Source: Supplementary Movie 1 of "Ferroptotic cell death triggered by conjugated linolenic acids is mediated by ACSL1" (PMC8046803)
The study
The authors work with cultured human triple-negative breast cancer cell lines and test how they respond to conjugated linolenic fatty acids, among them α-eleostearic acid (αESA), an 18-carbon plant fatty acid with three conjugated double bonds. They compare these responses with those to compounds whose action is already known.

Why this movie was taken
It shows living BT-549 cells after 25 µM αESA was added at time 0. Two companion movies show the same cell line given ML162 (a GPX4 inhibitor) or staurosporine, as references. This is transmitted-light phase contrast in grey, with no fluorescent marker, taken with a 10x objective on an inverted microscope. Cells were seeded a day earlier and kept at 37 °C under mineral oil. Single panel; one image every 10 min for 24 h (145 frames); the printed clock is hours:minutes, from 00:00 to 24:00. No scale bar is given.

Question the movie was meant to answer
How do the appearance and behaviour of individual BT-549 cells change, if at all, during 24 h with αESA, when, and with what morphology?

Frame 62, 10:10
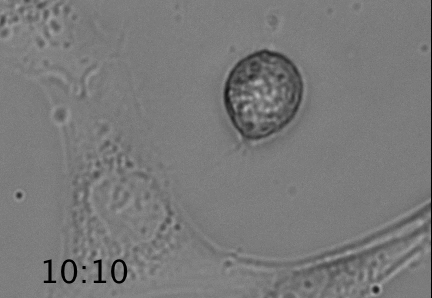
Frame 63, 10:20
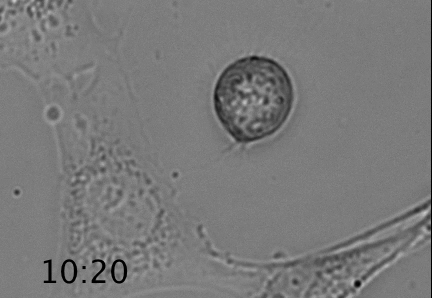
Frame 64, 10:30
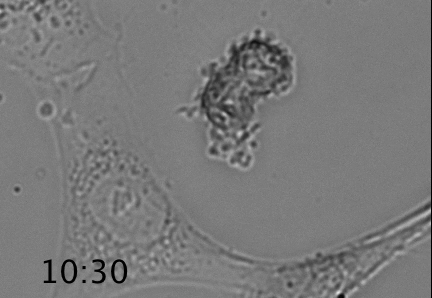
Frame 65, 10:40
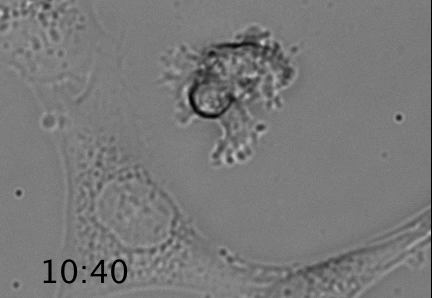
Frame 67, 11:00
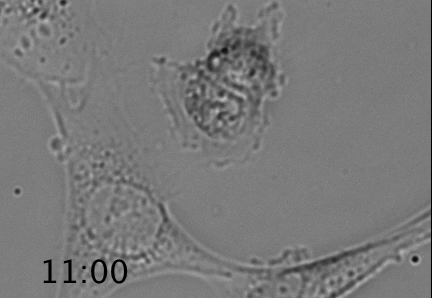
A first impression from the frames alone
The rounded daughter is already larger in outline than its mother was in mitosis, so swelling may start before the balloon. Seen: at 19:50 the central daughter is a smooth, pale, near-circular body whose outline is visibly wider, by roughly a quarter, than the mother's outline at 10:10-10:20. Inference: a daughter should not exceed its mother's mitotic volume nine hours after division, so if the body is near-spherical, water entry began during rounding while the outline was still smooth. Rounding would then be partly osmotic rather than purely contractile. Caveat: a flattened, still-attached cap would also look wider and paler.

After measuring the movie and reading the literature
Rounded dying cell wider than its dividing mother
One of two dying fatty-acid-treated cancer cells had, on rounding, an outline about a fifth wider than its mother's in mitosis, but no height was measured, so a flattened dome explains it as well as swelling, and swelling before rupture is already known for this kind of death.

What is missing comes first: nothing here measures height or volume, and there is no dye, osmoprotectant or untreated control. Whether water entered early is therefore untested.

A breast cancer cell divides at about 10:30, and one daughter dies after 19:20. The first reader noticed that the rounded daughter is wider than her mother was in mitosis. That is real, in one of the two pairs that can be measured. The mother covers 5258-5370 px2; the daughter covers 7580 px2 at 19:50, about 19% wider and 43% larger in area, with repeat frames agreeing within about 2%. The lineage holds by eye. The dying neighbour, from another division, goes the other way: 4040 px2 against about 4697 px2 for its presumed mother, whose outline lies close to the frame edge, and it still balloons ten minutes later. Being larger than one's mother is not needed for ballooning.

Does the excess mean swelling? A sphere of that width would hold 1.7 times the mother's volume. A dome only 0.34-0.41 as high as wide would hold half to two-thirds of it, with no water entry. The daughter is still tethered and cornered, as a partly attached cell would be. Her outline grows from 19:40 to 20:30, running into the balloon, but the only step before the balloon is visible, 6%, is partly shared by the neighbour (4%) while focus drifts.

The references help only in part. One ML162 cell grows 29% in area while smooth and round, fading as it does, before its ghost is clear; a second grows less, after a slight fall. A staurosporine cell shrinks by a third but later regains 15%, and another swells late, so growth of a round outline is not specific.

The stronger idea, that rounding itself is partly osmotic, has published evidence against it: in fibroblasts given RSL3, PEG 8000 blocks calcium entry and death but not rounding.

The source text says only that death is sudden and resembles ML162; Figs 1-2 and the two supplements searched give no size, and Figs 3-9 were not opened. Volume rise before rupture is already reported for ferroptosis. What is left as new is a size reference used once. I judge some early swelling in this cell about as likely as not (45%), and volume above the mother's unlikely (20%). Height or volume imaging from the spread state to 20:30 would decide.

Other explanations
1. Flattened body of ordinary volume up to 19:50. For: tethers, corners, paleness, modest height needed. Against: the outline widens from 19:40 instead of shrinking as rounding completes. About 50%.
2. True swelling past the mother's volume under a smooth outline. For: paleness, ML162 precedent. Against: no height data; left cell does not do it. About 20%.
3. Some swelling in a body that remains flat and below the mother's volume. Fits both the growth and the anchoring; not separable from 1. About 25%.
4. Growth or unequal division alone. A sphere would need about 3.4 times half the mother's volume. Under 5% as sole cause; may contribute.
5. Focus or display. Cannot give 43% given 0.9-2.1% repeatability: under 3% for the main excess; about 30% for the single 19:50 step.
6. Wrong lineage. No swap seen: under 5%.

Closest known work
Nearest opened: PMC8167089. In NIH-3T3, HT-1080 and Mda-157 cells ferroptosis runs through rounding, a single swelling bleb, then breakdown; in NIH-3T3 with RSL3, PEG 8000 blocks calcium fluxes and progression but not rounding. Same sequence; different inducers and lines; speaks against osmotic rounding.
PMC11283900 (review, opened): reports 3-D imaging after RSL3 with a 10-20% volume rise and raised membrane tension, leading to cation flux and rupture. Same idea, with real volumes; the primary paper (Hirata et al. 2023) was not opened.
PMC10987646 (opened): cell swelling comes before NINJ1-dependent rupture.
PMC10657445 (opened): swelling activates NINJ1; ML162 included.
Riegman et al. 2020 was searched for, not found.
Left as new: only the use of the mother's mitotic outline as a size reference, in one αESA-treated cell; not found in one search, and it does not settle volume.

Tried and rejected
Unconstrained contours locked onto the inner body in main frames 122, 123, 126-128 and in ML162 frames 29-33; refitted with larger inner limits. ML162 outlines after frame 25 touch a neighbour and are not relied on; the second ML162 cell (2777, 2716, 2686, 2878, 2950, 3456 px2) first falls slightly and its last value is contact-affected.
Integrated darkness as a mass proxy: daughter about -96,000, mother -161,000 to -174,000; it cannot tell thin from diluted. In the ML162 cell it was not constant (-102,000 rising to -135,000, then -112,000), so my first wording that it 'roughly holds' is withdrawn.
The earlier +67% ML162 figure is narrowed to +29% for the smooth stage.
Staurosporine: 3401 to 2298 px2, then 2699 at 13:30; a second cell swells late by eye, so it is not a clean negative.
Absolute sizes not compared between movies, since scaling may differ.

